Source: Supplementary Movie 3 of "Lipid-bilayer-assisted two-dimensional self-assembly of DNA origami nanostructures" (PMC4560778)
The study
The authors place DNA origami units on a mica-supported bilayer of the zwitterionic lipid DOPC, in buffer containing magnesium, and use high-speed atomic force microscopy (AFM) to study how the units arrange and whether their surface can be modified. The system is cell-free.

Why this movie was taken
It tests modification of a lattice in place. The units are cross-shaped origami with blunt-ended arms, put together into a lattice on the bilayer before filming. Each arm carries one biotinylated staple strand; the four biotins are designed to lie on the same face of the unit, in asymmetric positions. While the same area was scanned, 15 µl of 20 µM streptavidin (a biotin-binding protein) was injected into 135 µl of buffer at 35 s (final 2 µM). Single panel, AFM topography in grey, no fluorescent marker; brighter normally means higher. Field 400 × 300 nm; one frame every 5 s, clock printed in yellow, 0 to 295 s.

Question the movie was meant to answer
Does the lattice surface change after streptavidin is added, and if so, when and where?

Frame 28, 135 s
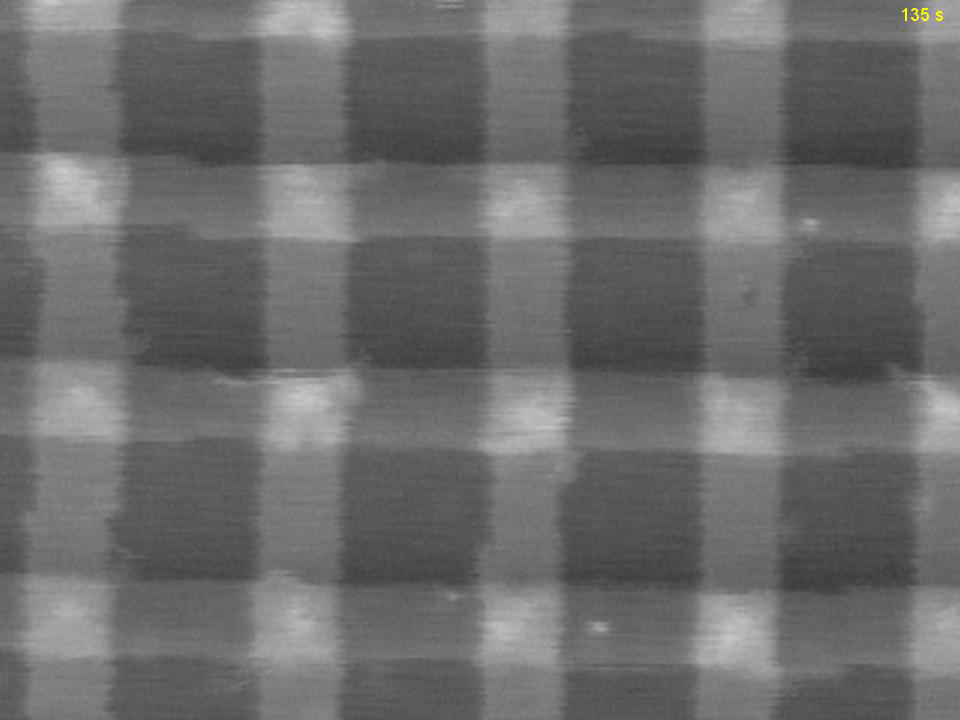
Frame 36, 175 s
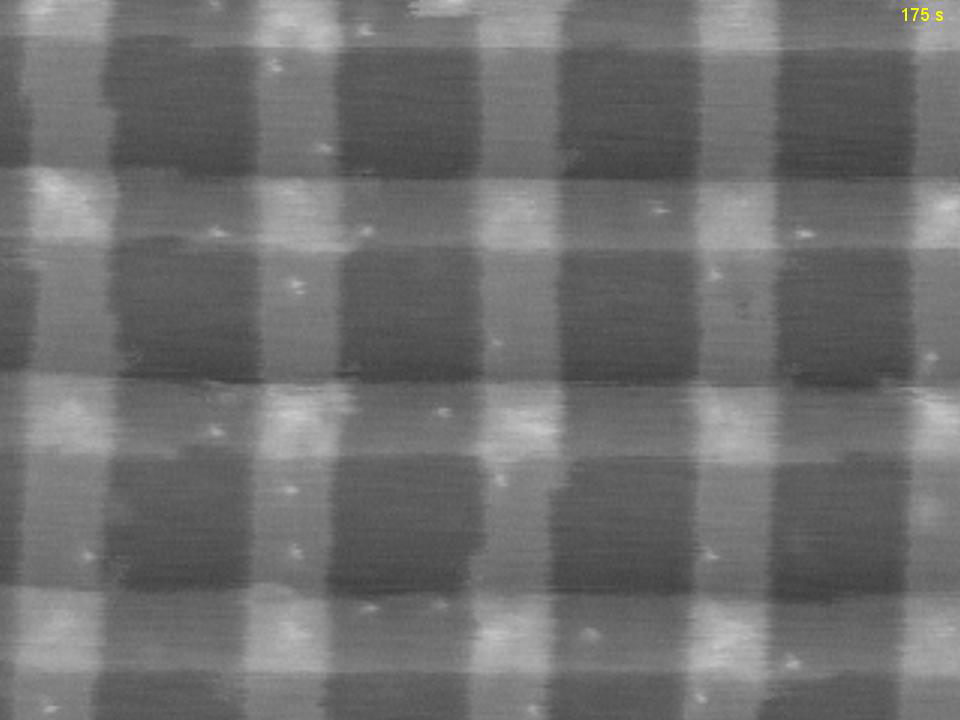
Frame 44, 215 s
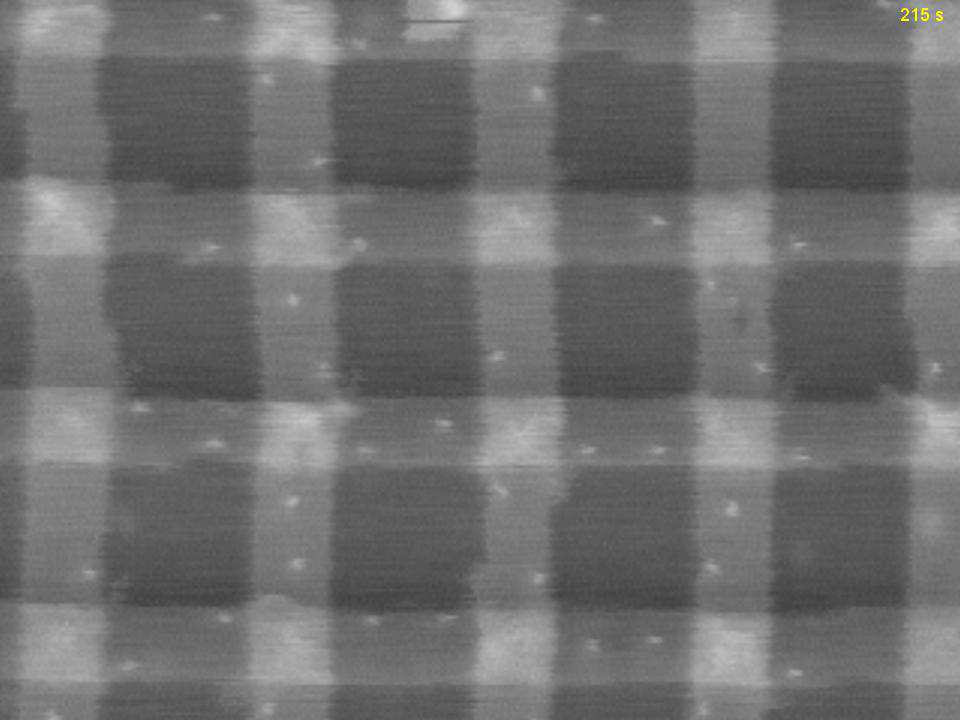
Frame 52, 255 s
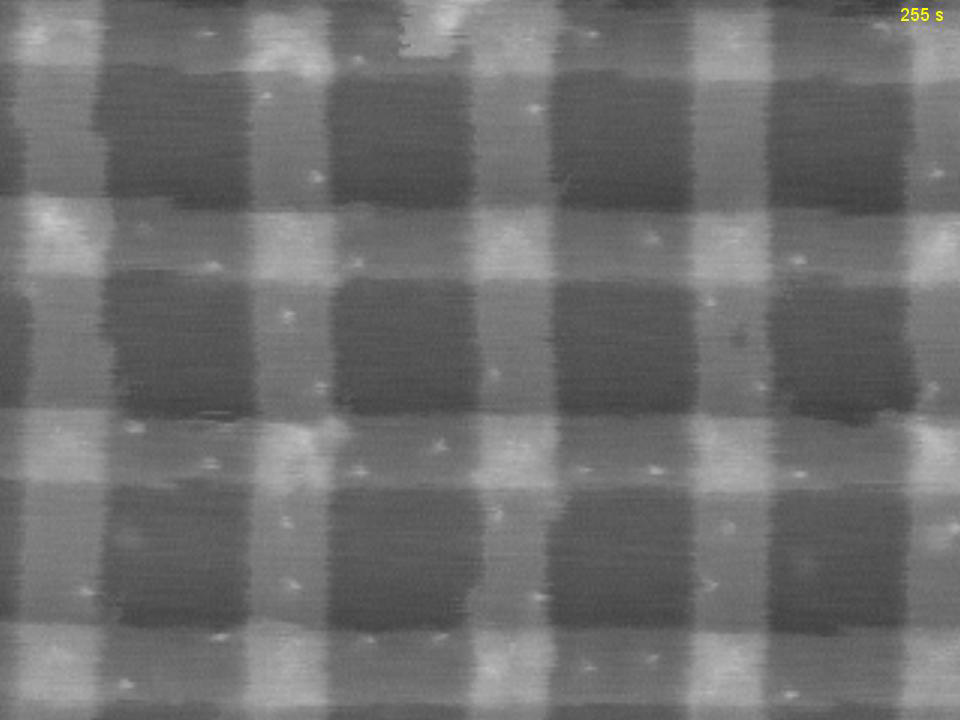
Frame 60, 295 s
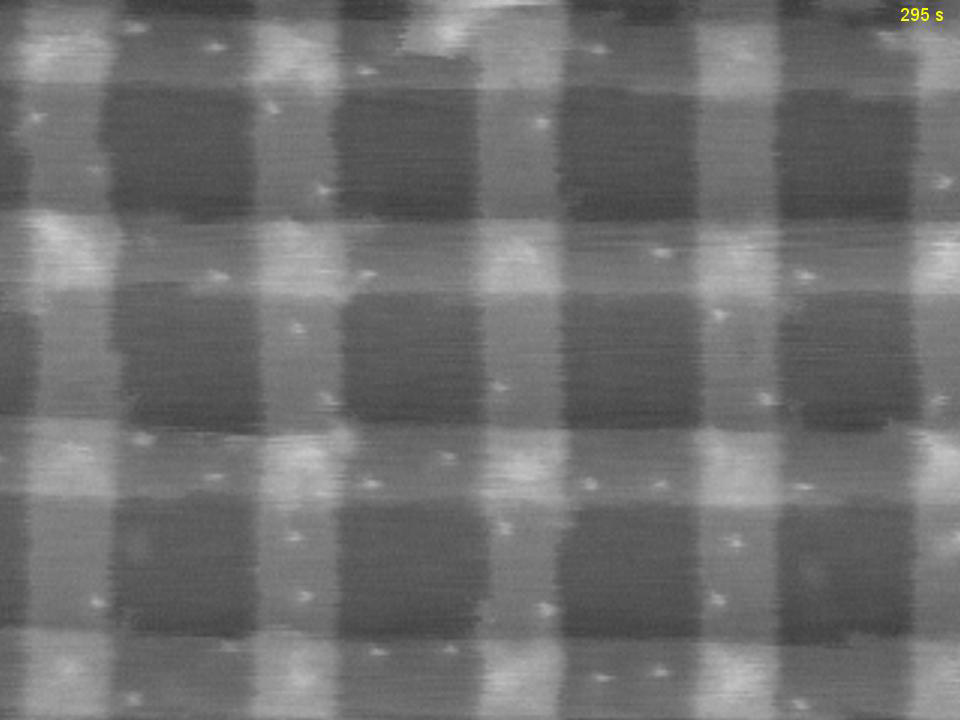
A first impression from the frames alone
Neighbouring units share one face but are rotated at random in quarter-turns. Streptavidin points sit about 30 nm from junctions, off the arm midline by different amounts. In the notes' mapping, seven units with four points fit one asymmetric order of the same handedness, and all four quarter-turns occur. The inference is that blunt-end joining fixes position but not rotation, while adsorption or lattice growth favours one face. The lattice would then be regular in outline but disordered in its addressable sites, which matters for patterning cargo. Seven units is a small sample.

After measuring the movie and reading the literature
DNA tiles sit at different quarter-turns
In a tidy-looking sheet of cross-shaped DNA tiles, protein tags show ten readable tiles turned by different quarter-turns; tagged tiles mostly show one face because tags reach only exposed sites, and the authors' supplementary figure already marks such turns.

What counts against the finding comes first. The first reader counted seven units with four points; only four have four, as the authors also say, and their turns are N, N, E, N. The remaining turns, S and W, rest on one three-spot unit each. The neighbour test leans, weakly, against pure randomness. The observation is therefore partly confirmed.

What is seen: after streptavidin, bright points appear on the arms and persist. In each unit's own frame they reproduce the asymmetric biotin layout of Fig. 4a. All nine units with three or more points fit best biotin-side-up; in eight the next template has a residual of 5 nm or more, and in one the face is undecided. Ten usable units give N4, E4, S1, W1. Author-marked units in two further fields, 14 and 12, cover all four turns by my reading of the triangles. No turn exceeds 4 of 10, 5 of 14 or 4 of 12. Uniformity is not rejected, but samples are small.

The face inference is weaker. Biotins lie on one face, so a unit resting on it drops out of the fully tagged sample; uniform handedness is expected without any preference. The authors find 47% of units fully tagged, 95% of those facing up, against 92% site occupancy in solution, and conclude that faces are about equal. Yet this field has about ten up units and only two bare ones, fewer bare than equal faces would usually give, so a local facing-up patch or bias is not excluded. The bare units' faces were not seen: no structural mark before streptavidin oriented them, and late binding in the left column means a bare unit may merely be slow. The two units too sparse to assign both leaned facing-down.

Neighbours: of 29 adjacent pairs, 3 are parallel and 11 half-turned, against 6.9 and 6.8 expected, p about 0.05. The test was chosen after looking and neither data set alone is significant. It is a lead.

Untested: why rotation varies. Interchangeable blunt ends are the simplest inference, but no joint was measured. Other movies cannot help: Movie 4 is symmetrically labelled and Movie 1 unlabelled.

The source paper reports the faces and draws the rotations, matching my fits in 4 of 4 marked units of this movie; it does not count rotation in the passages read. For four similar arms this is expected. Real, ordinary, and largely already in print.

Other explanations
A. Adsorption or growth favours one face (the first reader's inference). For: 10 up against 2 bare in this field, which could also be a local facing-up patch or the choice of field. Against: the sample is conditional on exposed biotins, and the authors' larger sample leads them to nearly equal faces. About 15-20% for this field, under 10% as a general rule.

B. One dominant rotation, the rest misread. For: 3 of 4 four-spot units are N. Against: E is also firm in four-spot unit (2,2) and in three-spot units; in 8 of 9 units the next-best template exceeds the best by 3.5 nm or more; the authors' marks in this movie also differ (N, N, E, N). About 5%.

C. Neighbours are ordered. 29 adjacent pairs (11 movie, 18 Supplementary Fig. 6b): 3 same, 15 quarter-turn, 11 opposite; null 6.9 / 15.2 / 6.8; P(same) 0.048, P(opposite) 0.043. Movie alone 0.13 and 0.08; Supplementary Fig. 6b alone 0.19 and 0.18. Chosen after seeing the data, two tails tried, pairs read by eye. About 15%.

D. Bare units lack biotin, are shielded, or are slow. For: the left column bound late. Against: 92% occupancy in solution. About 20% for any one bare unit.

E. Spots are noise or scan artefacts. Against: absent before injection, persistent, at designed positions. Under 1%.

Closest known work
Nearest: PMC4560778 (source, opened). Same units and movie; reports faces and draws the rotations. What is left as new is only the count of rotations and the weak neighbour lead.

PMC9268156 (review of assembly on bilayers, passages opened): same cross lattice; lattice rearrangement, and streptavidin used to tell Cross-A from Cross-B; no unit rotation in the passages found.

PMC9853508 (review of lattice dynamics, passages opened): cites gold-nanorod cross-origami lattices in which monomer orientation is controlled by tuning stacking contacts; the uncontrolled case is not counted there.

PMC8000633 (review, passages opened): lists Tikhomirov, Petersen and Qian 2016, 'Programmable disorder in random DNA tilings'. I did not open that paper; that it uses randomly turned square tiles is from memory.

PMC12643347 (passages opened): face control of single chiral origami on mica, not unit rotation in a lattice.

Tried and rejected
Mark-free orientation from pre-injection frames: weak agreement (p about 0.04; 5-6 of 10 correct leave-one-out); bare units could not be oriented. Not used.
Loose-window template scoring: correct turn won in the four-spot units, but unit (3,1) scored 3/3 for both faces and (2,3) scored 3/4 on a facing-down template; replaced by residual fits.
Units (0,2) and (2,0), first given turns W and S by eye, were dropped after the fits; both leaned facing-down.
First registration failed on a library argument; redone.
Not run, for lack of calls: an independent second reading of the Supplementary Fig. 6b triangles, and clustering with the omitted units included.

